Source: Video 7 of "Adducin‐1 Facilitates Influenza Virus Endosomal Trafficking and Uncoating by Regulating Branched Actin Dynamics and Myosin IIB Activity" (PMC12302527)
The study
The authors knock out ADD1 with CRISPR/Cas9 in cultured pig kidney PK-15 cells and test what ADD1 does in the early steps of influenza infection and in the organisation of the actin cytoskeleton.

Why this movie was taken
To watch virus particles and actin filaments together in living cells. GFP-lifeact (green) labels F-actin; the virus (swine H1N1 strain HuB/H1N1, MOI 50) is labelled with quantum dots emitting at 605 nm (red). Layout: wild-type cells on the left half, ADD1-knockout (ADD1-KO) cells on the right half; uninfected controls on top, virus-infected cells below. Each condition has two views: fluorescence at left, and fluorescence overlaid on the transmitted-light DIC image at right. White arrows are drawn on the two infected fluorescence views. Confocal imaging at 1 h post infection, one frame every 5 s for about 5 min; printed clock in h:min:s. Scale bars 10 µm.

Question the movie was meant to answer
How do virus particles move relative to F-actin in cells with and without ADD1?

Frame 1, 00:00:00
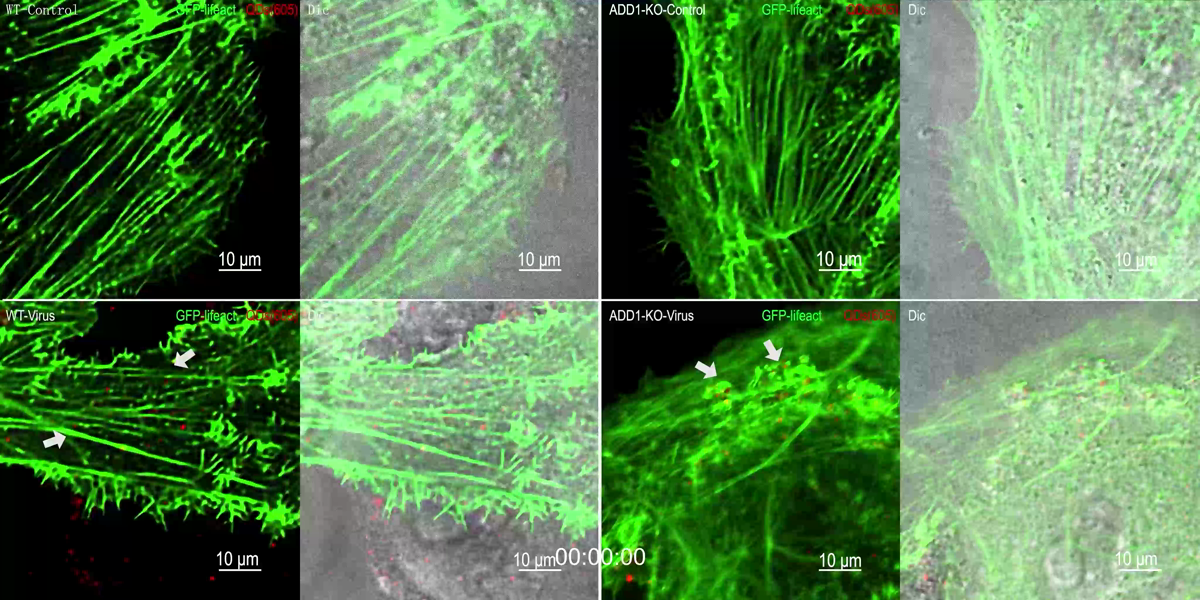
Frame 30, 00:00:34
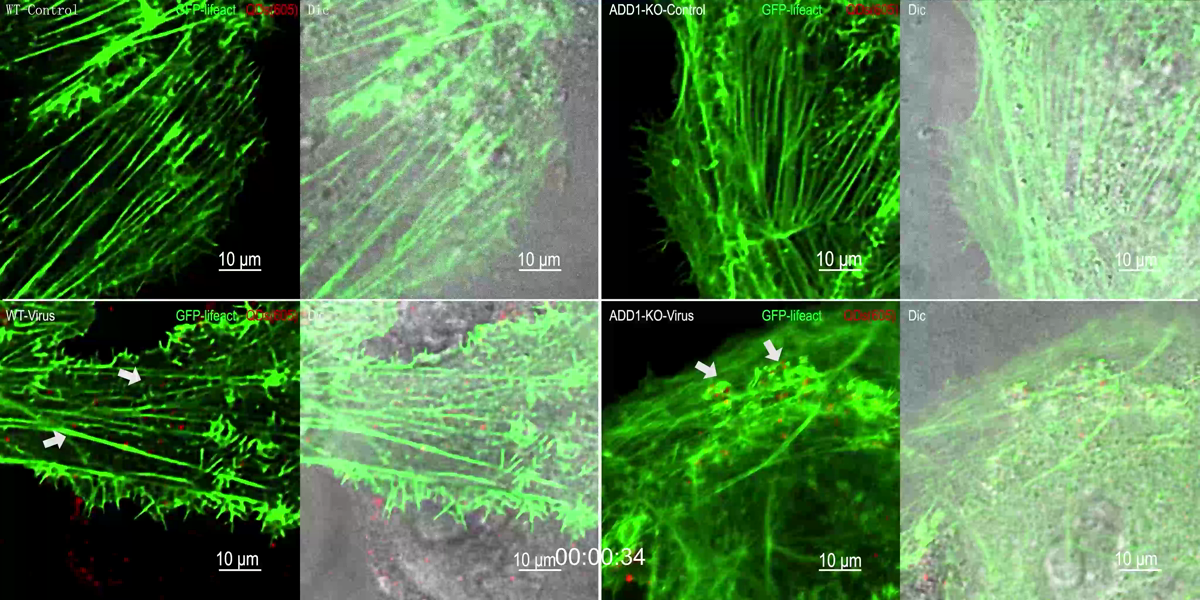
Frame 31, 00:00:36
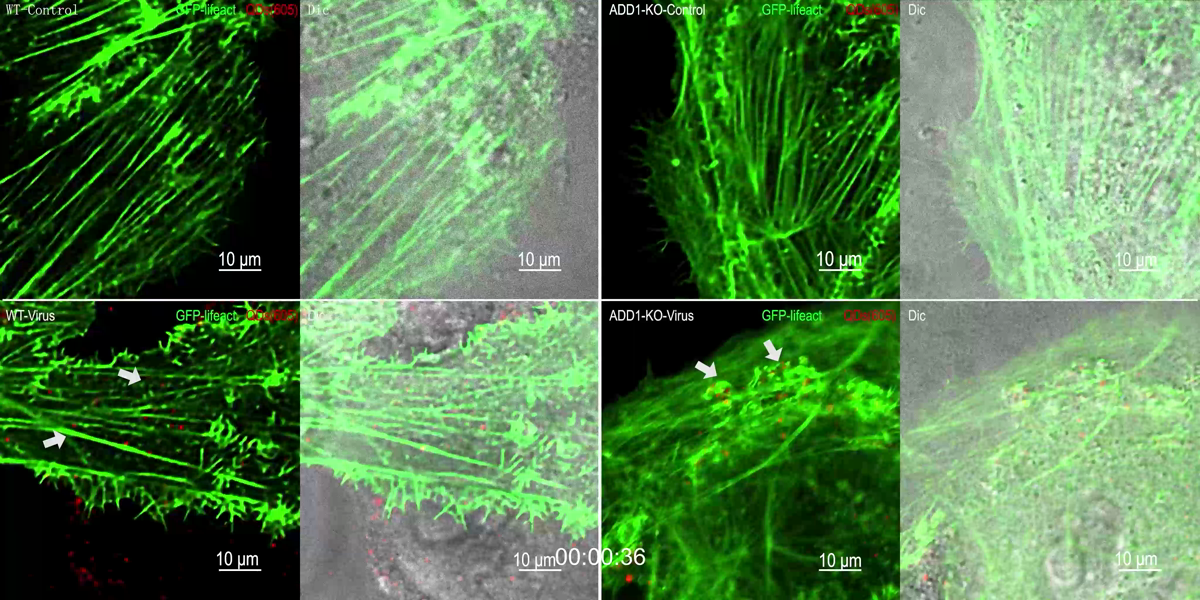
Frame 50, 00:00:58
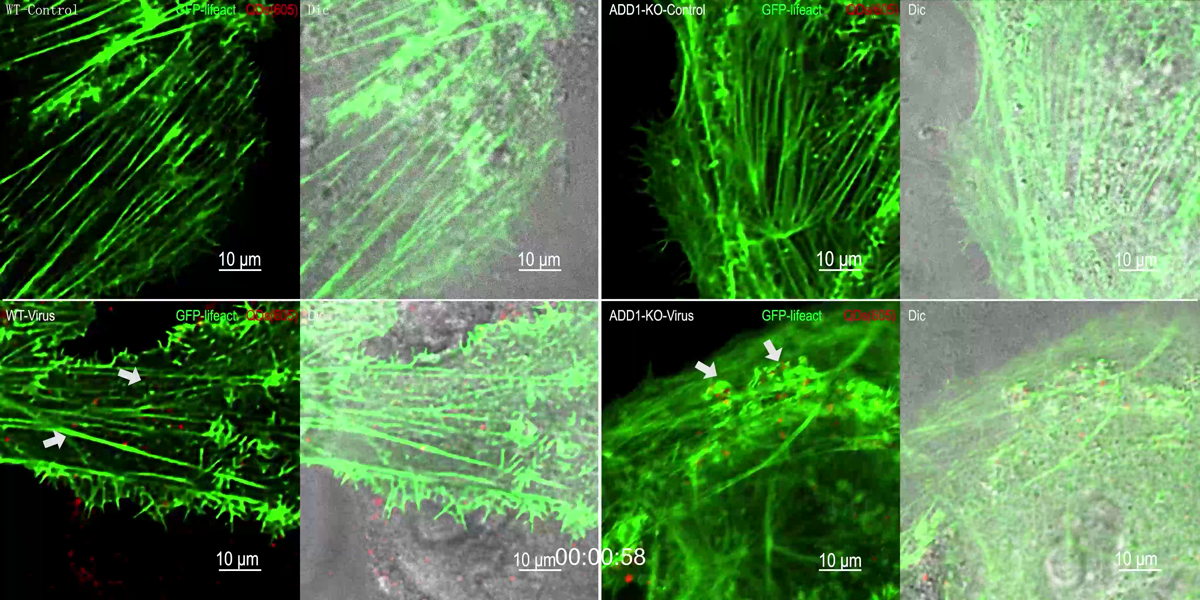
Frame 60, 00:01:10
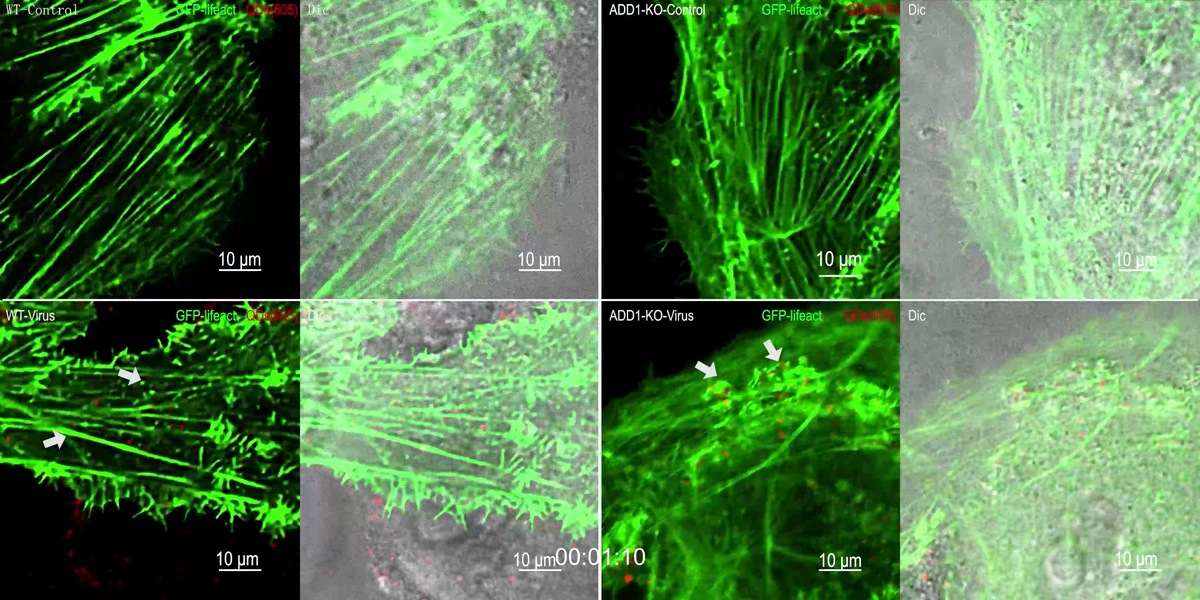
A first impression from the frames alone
Actin cap over a virus group hollows into a thin ring while the virus stays put. Seen: the patch starts as a dense cap about 6 µm across with virus beneath or inside it. Its lifeact thins from about 00:02:15, and by about 00:04:12 it is a faint, broken ring or arc with the particles exposed in its hollow. The particles do not disperse. Inference: visible actin and virus immobility are separated here, because losing the cap does not release the particles. This could be a stalled macropinocytic cup or ruffle whose actin dismantles without closing, perhaps because ends are not capped. Known from other cells: productive cups usually close within minutes. The alternative is a focal plane rising through a dome, which would also turn a cap into a ring.

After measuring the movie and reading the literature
Actin cap over virus was already hollow
In one ADD1-lacking cell, the actin patch beside stuck flu particles was already an open horseshoe when filming began; its hollow deepened modestly in the first two minutes and then filled with haze, so the movie does not show a cap dissolving into a ring.

First, what could not be tested: this is 1 patch in 1 infected knockout cell, in one optical section, without membrane, fluid or depth marker, rescue or repeat. Focal drift and a stalled macropinocytic cup both remain unproven.

The reader saw a dense actin cap over a virus group turn into a thin ring from about 02:15 while the particles stayed. The dimming and the immobility are there; the late transition is not. At frame 1 the structure is already an open horseshoe about 8 um wide around a dark hollow, and Fig. 5e appears to show the same patch in that shape throughout. The hollow/rim ratio is 0.595 at 5 s, about 0.51 at 100-136 s, and 0.596 at 296 s; a synthetic filled cap gives 1.00. The same course appears at three matched codec phases.

One result goes against calling this pure artefact. The early deepening is locally unusual: the valley falls to 0.77 of its starting ratio by 136 s, against a median of 0.98 in 144 other bright windows of the cell, in the lowest 1%; it is still in the lowest 6% at 293 s. The hollow's area grows from 4.9 to 7.2 um2. Much of this is present by 37 s, and from a 37 s baseline it is less unusual. Comparable deepening by 136 s occurs in 10 of 65, 9 of 130 and 1 of 67 windows of the other three panels, so it is not particular to virus or knockout. I read it as modest local remodelling, cause unknown.

The overall dimming is ordinary for the cell: 84% retained against a median of 86%. Meanwhile signal falls to 0.87 at the free margin and rises to 1.46 deep inside, and the nuclear outline emerges. That fits a rising section or a thickening cell, but DIC sharpness does not change, so drift is an inference. Saturation, compression and frame-by-frame deconvolution limit intensity readings.

Three of three tracked particles move 0.2-0.7 um net, like the four reference spots. Their immobility is the paper's own result (0.84 um accumulated; Fig. 5e-g). The proposed separation of immobility from actin fails because most of the actin wall persists: the lower clump goes only from 236 to 224.

The WT view has no comparable patch with virus, and the other lifeact movies sample every 3 min. Verdict: dimming and immobility confirmed, late cap-to-ring transition not; a small early deepening remains. Low interest.

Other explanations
1. Optical and fading effects alone, with no local actin change: about 25%. For: upper-patch saturated area follows haze (r = -0.89) and control-panel fading (r = 0.90), which cannot be separated; frame-by-frame deconvolution, saturation and codec refreshes; much of the deepening is already in place by 37 s. Against: deepening in the lowest 1-6% of same-cell windows and mostly before the haze rises.
2. Stalled macropinocytic cup or ruffle dismantling without closure for want of capping: about 5%. For: horseshoe shape, early deepening, left limb 227 to 166. Against: lower limb 236 to 224, no net hollowing in intensity ratio, no cup marker, no comparator.
3. Bleaching alone: about 3%. KO control mean falls 85.9 to 64.3, but bleaching cannot raise haze.
4. Lateral drift or another cause: about 2%; panel shift at most 0.2 px.

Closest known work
PMC12302527 (source, opened): nearest; same cell and trapped particles, but no statement on the hollow. What is left as new is only a modest early deepening of one patch's hollow. PMC5481797 (opened in passages): circular dorsal ruffles expand, contract and collapse, and pinned ones outlive normal ones; same is a ring-like actin structure, different is that nothing propagates here and no virus is studied there. PMC7616836 (opened in passages): stalled-wave model of Dictyostelium macropinocytic cups; same is an actin ring, different are the cells and the 3D evidence. PMC8590015 (abstract only): Phafin2 and actin reorganisation at forming macropinosomes; not ADD1 or virus.

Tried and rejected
Rejected: late cap-to-ring transition (hollow/rim ratio with filled-cap control); codec phase as the sole cause of the deepening (three phases; a check returned no output and was rerun as 41); lateral drift. Inconclusive: DIC focus test; haze versus fading correlation. Came out against a pure-artefact reading, so that was withdrawn: same-cell valley ranking. Searches for influenza macropinocytosis and ruffles, failed cups, virus actin cages, capping protein or adducin with macropinocytosis, and quantum-dot influenza tracking found no match.

